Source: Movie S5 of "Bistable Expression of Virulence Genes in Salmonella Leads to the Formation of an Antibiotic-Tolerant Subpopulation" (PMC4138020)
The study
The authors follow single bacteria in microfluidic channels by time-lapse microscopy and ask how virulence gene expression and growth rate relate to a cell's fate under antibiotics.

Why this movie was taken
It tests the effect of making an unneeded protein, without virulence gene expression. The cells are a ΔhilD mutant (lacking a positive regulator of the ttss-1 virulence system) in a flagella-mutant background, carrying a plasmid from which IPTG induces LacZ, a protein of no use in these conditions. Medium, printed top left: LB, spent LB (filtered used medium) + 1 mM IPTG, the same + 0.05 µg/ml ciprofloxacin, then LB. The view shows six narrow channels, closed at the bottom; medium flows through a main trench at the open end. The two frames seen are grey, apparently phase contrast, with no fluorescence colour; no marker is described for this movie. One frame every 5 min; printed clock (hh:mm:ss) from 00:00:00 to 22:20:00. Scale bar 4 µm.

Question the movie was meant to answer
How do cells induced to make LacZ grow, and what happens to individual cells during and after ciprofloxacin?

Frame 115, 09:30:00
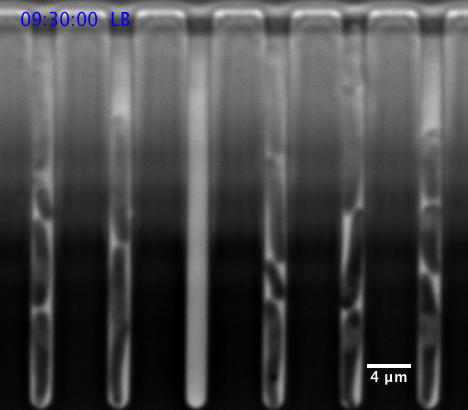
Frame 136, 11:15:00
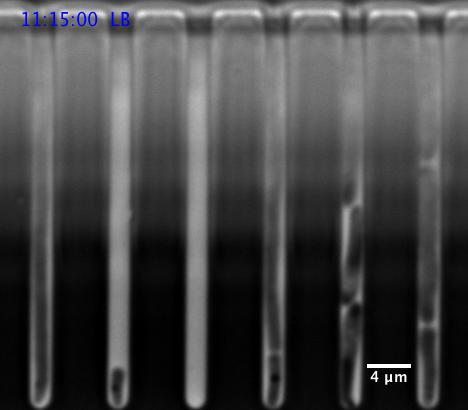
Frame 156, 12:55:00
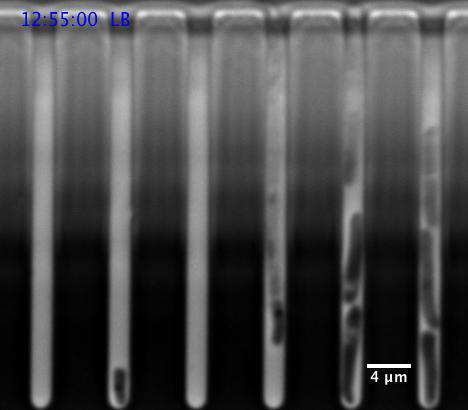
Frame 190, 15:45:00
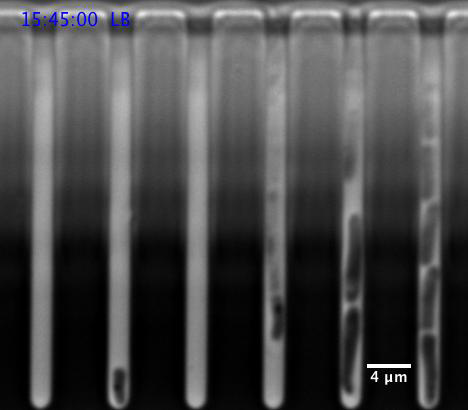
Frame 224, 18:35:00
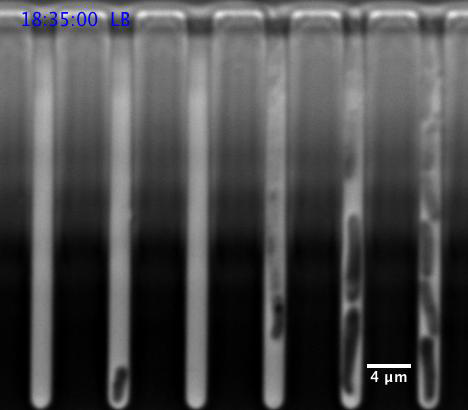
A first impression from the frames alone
The fastest regrowers become filaments and are lost; a slow restarter divides early and founds the only surviving lineage. Seen: after ciprofloxacin removal, the deepest cells of three files regrow first (30-45% by 09:30). They become undivided filaments of up to about 25 µm, and none leaves a proliferating lineage in view. The sixth-channel cells gain only 15-20% by 09:30, divide by 10:05 and again by 11:00, and recover a 25 min doubling. The other slow file (fifth channel) stops for good, so slow regrowth is not sufficient. Established: quinolone breaks are repaired by recombination, and replication or growth on damaged DNA can worsen damage. Inference: a short delay before full biosynthesis may let repair and septation finish before mass outruns chromosome integrity. If so, growth during recovery, and not only before the drug, would sort fates. There is one survivor, and filaments that reach the mouth are preferentially washed out, so this is a hypothesis.

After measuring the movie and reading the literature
Slow restart after ciprofloxacin: seen, but proves little
After the antibiotic is removed, the only lasting lineage (1 of 5 channels) comes from a slowly restarting cell, but other slow cells left no lineage and most fast cells disappeared without their fate being seen, so the movie cannot show that a slow restart protects.

The test that the claim needs, survival against regrowth rate with earlier growth held constant, cannot be run here: there are five occupied files and one surviving lineage.

What is seen. After washout the deepest cells lengthen by 32% (ch1), 46% (ch2), 41-55% (ch4), 17% (ch5) and 15% (ch6) between frames 105 and 115. Only ch6, the slowest of five, leaves a growing file. Two of the three fast filaments did divide, near the closed end. One of the three died in view (ch4); ch1 and ch2 vanished within one 5-min step, by ejection or sudden lysis. In ch6 the basal daughter stayed at 6.2-6.9 µm for 11.5 h, the upper product was pushed out, and the segment between founded the lineage.

Why this does not show protection. Of three slow cells followed, one founded a lineage, one stopped (ch5) and one was ejected (ch4 second cell). The slow pair was also slow early in the drug: 0.36 and 0.39 doublings/h against 0.63 and 0.53 in ch1 and ch2. Fig S8 plots that relation for this experiment. My preferred reading, that fate was mainly set before and during the drug, is itself weak (about 50%): late in the drug ch6 was the fastest of these four (0.13 against 0.09, 0.04 and 0.00), ch5 was equally slow and stopped, and clean pre-drug rates are missing.

Other movies. In S1 one surviving file of several cells grew from 159 to 292 px between frames 89 and 99 (+84%), while two non-surviving basal cells did not lengthen. In S2 a survivor file passed through a long cell that divided. These survivors express virulence genes, so this is not a clean test. Fitting the first reader instead, an upper cell mass in S1 regrew fast and was lost.

Literature. Delaying growth after fluoroquinolone is already known to raise survival through RecA-dependent repair, by manipulation. Filamenting cells can be the survivors. The movie adds one uncontrolled lineage.

One small point remains: the paper counts one division after the drug as survival, so ch2 and ch4 might count although neither left a lineage; their actual scoring is unknown. The interior-segment founder is a single case, and basal cut-offs also occur in two files that left none. DNA damage, repair and the content of the dark zone were not tested.

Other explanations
1. Chance plus washout alone, about 30%. For: 1 survivor in 5 files; ch1 and ch2 fates unseen; all followed upper cells were ejected. Against: ch4 died in view and ch5 stopped in view, so not every loss is washout.

2. Slow restart itself protects, about 15%. For: ch6 is the slowest of 5 and the only lineage; delaying growth after fluoroquinolone raises survival in published experiments; in S1 an upper cell mass (x=482) regrew by roughly 60% in 55 min and was then lost (read by eye). Against: of 3 slow cells followed (ch6 and ch5 deepest, ch4 second), 1 founded a lineage, 1 stopped and 1 was ejected; in S2 (x=41) a slowly lengthening cell collapsed; in S1 one surviving file grew fast.

3. Whole-cell gain understates growth of the active part, about 5% as the main explanation. For: in ch6 a dark basal zone keeps its edge at rows 297-299 over frames 104-114 while the pale middle lengthens. Against: the edge moves to 293-295 by frames 116-120 and 285 at 130, so the zone is not strictly static; and ch2, with a similar dark base, still gained 46%.

4. Drift or splicing artefact: rejected.

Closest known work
Nearest, PMC13592689 (opened by word search): inhibiting growth after fluoroquinolone (starvation, toxins, rifampicin, chloramphenicol) raises stationary-phase E. coli persistence by giving time for RecA-dependent repair; it cites about 5-fold better Salmonella survival in poor medium. Same idea as the finding, tested by manipulation. Left as new here: only an uncontrolled single lineage in a growing Salmonella strain.

PMC6414640 (opened by word search): ofloxacin persisters of E. coli filament, then septate at several places and many daughters replicate. Differs: filamentation precedes survival.

PMC12074638 (opened by word search): all identified ciprofloxacin persisters of E. coli were growing before the drug, one shown filamenting extremely. The unequal division I read there is after ampicillin.

PMC4138020 (source, opened): slower growth before and early in the drug goes with survival.

PMC11578582 (abstract only): old daughters of E. coli have more aggregates and elongate more slowly.

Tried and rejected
Drift and splicing rejected. Automatic tracks are usable for deepest cells after frame 105, not for pale septa, for ch5 upper cells or for cells leaving the channel. Back-tracks crossing divisions were discarded (ch4 before frame 88; ch1 and ch2 before about 66), so pre-drug rates are missing. S1 stack heights at frames 86-88 were wrong (debris above) and are not used. Septa in ch2 and ch4, the S1 x=482 upper mass, S2 cells and the absence of basal cut-offs in S1/S2 were judged by eye. Literature searches for multinucleated filaments and for Salmonella single-cell recovery returned no closer match. Absence from ten searches is not proof of absence.

